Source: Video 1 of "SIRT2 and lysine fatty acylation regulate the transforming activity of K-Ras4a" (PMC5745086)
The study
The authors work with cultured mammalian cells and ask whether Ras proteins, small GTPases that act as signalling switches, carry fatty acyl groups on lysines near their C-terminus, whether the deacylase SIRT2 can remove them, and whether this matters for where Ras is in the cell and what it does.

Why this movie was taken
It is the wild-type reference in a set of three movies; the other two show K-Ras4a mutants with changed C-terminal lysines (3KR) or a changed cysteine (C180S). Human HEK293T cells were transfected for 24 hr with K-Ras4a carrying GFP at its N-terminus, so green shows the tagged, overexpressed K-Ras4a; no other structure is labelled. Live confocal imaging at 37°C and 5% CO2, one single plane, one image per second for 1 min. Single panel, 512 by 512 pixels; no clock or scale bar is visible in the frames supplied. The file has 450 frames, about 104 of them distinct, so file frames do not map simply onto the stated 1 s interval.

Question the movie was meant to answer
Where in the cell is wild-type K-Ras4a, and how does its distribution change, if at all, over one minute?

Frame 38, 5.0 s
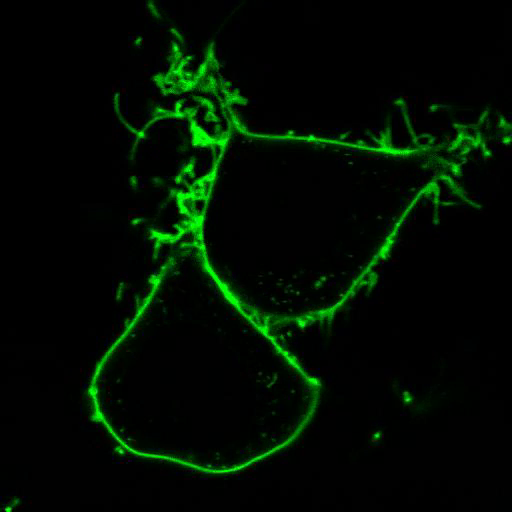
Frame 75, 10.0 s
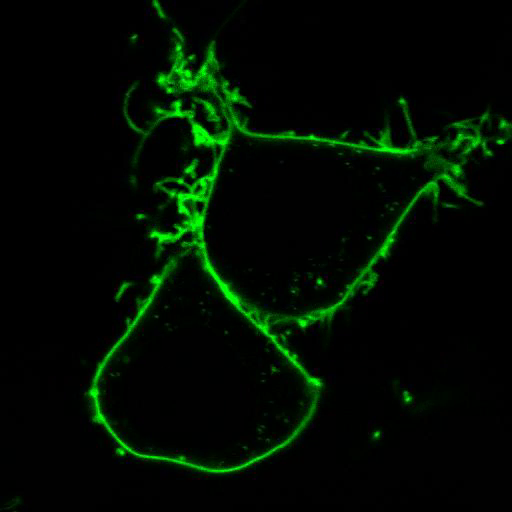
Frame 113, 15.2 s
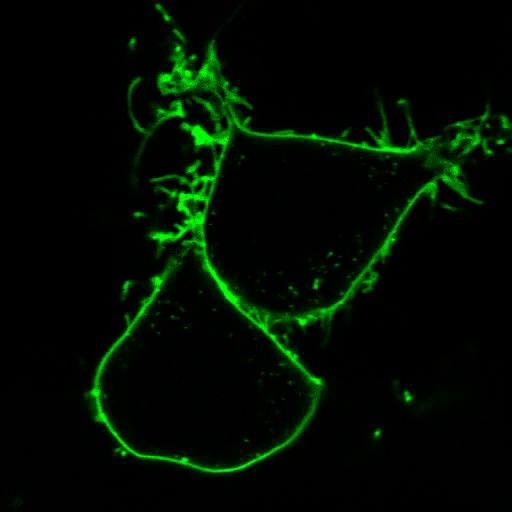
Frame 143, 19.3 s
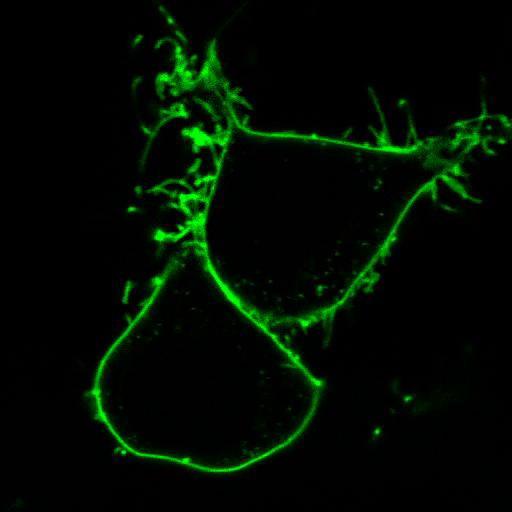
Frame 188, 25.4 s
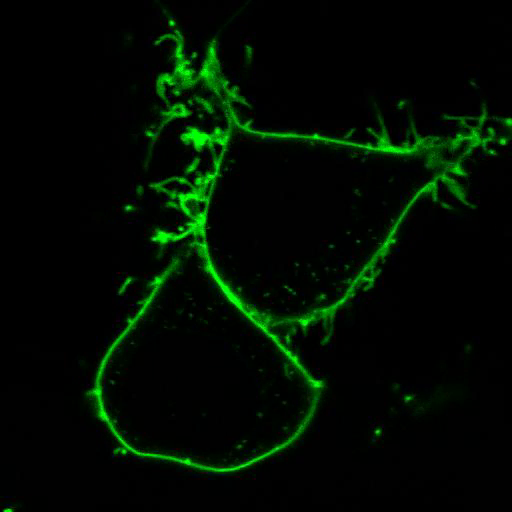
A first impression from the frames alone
A K-Ras4a-bearing tubule keeps recurring and pivoting at one site by the contact. Frames: a short tubule is visible at about 2-9 s, at 17-27 s (closer to the membrane, with one end apparently touching it) and at 45-60 s. It changes angle but keeps similar length and place, while nearby puncta rarely last from one image to the next. Established: endosomal recycling tubules carry lipidated cargo. Inference: this may be a tethered recycling tubule or a preferred tubulation site that carries K-Ras4a to or from the contact edge. It is the one internal structure that does not fit a simple picture of passing vesicles. Whether it is a single object is uncertain because it leaves view twice.

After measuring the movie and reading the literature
One K-Ras4a rod lingers beside a cell contact
In one of two touching human cells (one movie), a thin rod carrying K-Ras4a, about 1.2 micrometres long, tumbles in a small area beside the contact, is joined in the imaged plane to the contact membrane for eight seconds, then comes free, drops from view and returns; what the rod is was not tested.

First, what could not be tested: one label in one plane cannot tell a membrane tubule from a thin protrusion of the neighbouring cell, and neither mutant movie is a fair control. The finding is one rod in one of two wild-type cells, in one movie.

HEK293T cells making GFP-K-Ras4a show it mainly at the surface, with small internal dots that move too far in a second to follow. In the lower of two touching cells, near the corner where the contact ends, lies a thin rod about 13 pixels long, roughly 1.2 micrometres (scale inferred).

It is real. The file holds 60 distinct images, one per second. The rod is plain at 2-9 s, at the contact membrane at 17-24 s, free again at about 25-27 s, lost at about 29-40 s, dim at 41 s and clear until 59 s. Of 39 unbroken-line hits in this cell, 32 fall here; chance gave at most 14 in 1000 trials. Its runs of 7 and 13 s compare with at most 3 s elsewhere in either cell. The upper cell also has a hotspot above chance (13 of 30), but that is a bright blob, elongated only briefly.

The first reader was right that it can touch the membrane: brightness runs unbroken from rod to contact in 8 of 8 images at 17-24 s, while a dark gap lies between them in 6 of 6 tested at 47-58 s. 'Pivoting' needs changing: when free, its middle is the steadiest part and it hops about 4 pixels a second in a small area. Length and brightness agree before and after the gap, so it is probably one object.

A tubule fits slightly best (about 52%), more likely one open to the surface than a recycling-endosome tubule. A protrusion or fold poking into the cell is close behind (about 36%). The rod is dimmer than most outside filopodia when free but about as bright when attached, so brightness does not settle it. No growth, budding or transfer of K-Ras4a was seen.

The paper does not mention tubules, invaginations or contacts, and its live stills do not show the rod; it does report K-Ras4a overlapping Rab11. The nearest opened paper describes surface tubules carrying a lipid-anchored membrane marker; recycling tubules are also well described. What is left is the K-Ras4a cargo and the place, in one example. An extracellular dye and differently coloured neighbours in fast volumes would decide it.

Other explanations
1. A fine protrusion of the upper cell, or a surface fold, pushed into the lower cell: about 36%, raised after a check. FOR: unbroken join to the contact in 8 of 8 images at 17-24 s, filopodium-like brightness then, steady length, bending and wagging. AGAINST: dark gap to the contact in 6 of 6 images tested at 47-58 s (an out-of-plane base could explain it); dimmer than most filopodia when unattached.
2. Several unrelated tubules at a favoured site: about 8%. FOR: about 12 s unobserved. AGAINST: matching length and amplitude before and after.
3. Chance alignment of puncta or a file artefact: about 2%. AGAINST: resampling and runs over 7 and 13 distinct images. Compression may still hide dim parts.
4. Primary cilium, bacterium or mitochondrion: about 2%. It bends and turns by up to about 50 degrees in a second; no marker tests this.

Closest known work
Nearest opened: PMC5537229 (passages): plasma-membrane tubules of clathrin-independent endocytosis in COS1 cells, marked by GFP-mem and containing GFP-Rac1, seen in about 12% of carrier-treated control cells. Same: tubules with lipid-anchored markers. Differs: induced, tens of micrometres long, no K-Ras4a. Left as new: only the K-Ras4a cargo and the place beside a contact, in one example.
PMC8353527 (opened, passages): recycling tubules; long-lived GFP-Rab11 tubules rare (6 of 325 of those over 2 um lasted over 100 s). Differs: longer, other cargo.
PMC7948492 (opened, passages): make-up of tubular recycling endosomes; passages seen do not mention Ras cargo.
PMC8010249 (opened, passages): review; palmitoylated H-/N-Ras on recycling endosomes, citing PMC2953436 (not openable).
PMC6625090 (opened, passages): K-Ras G12V prefers flatter, H-Ras curved membrane; no tubule.
PMC8110786 (abstract only): PACSIN2/EHD4/MICAL-L1 at endothelial junctions; different cells and cargo.
PMC3946293 (abstract only): junction material taken into a neighbouring cell; bears on rival 1.

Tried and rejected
Blob elongation: merged puncta and, in a check, an unsealed cell mask; replaced by an unbroken-line detector (a check stopped early on time). Hinge test: no end pivot at 2-9 or 47-59 s. Line fits at 17-26 s discarded; replaced by the gap test. Dimness as proof against a filopodium: weakened by a check. 'Upper cell has nothing like it': narrowed, since it has a clustered but short-lived hotspot. Automatic 3KR comparison: dense puncta give false lines. Searches found no direct K-Ras tubule report.

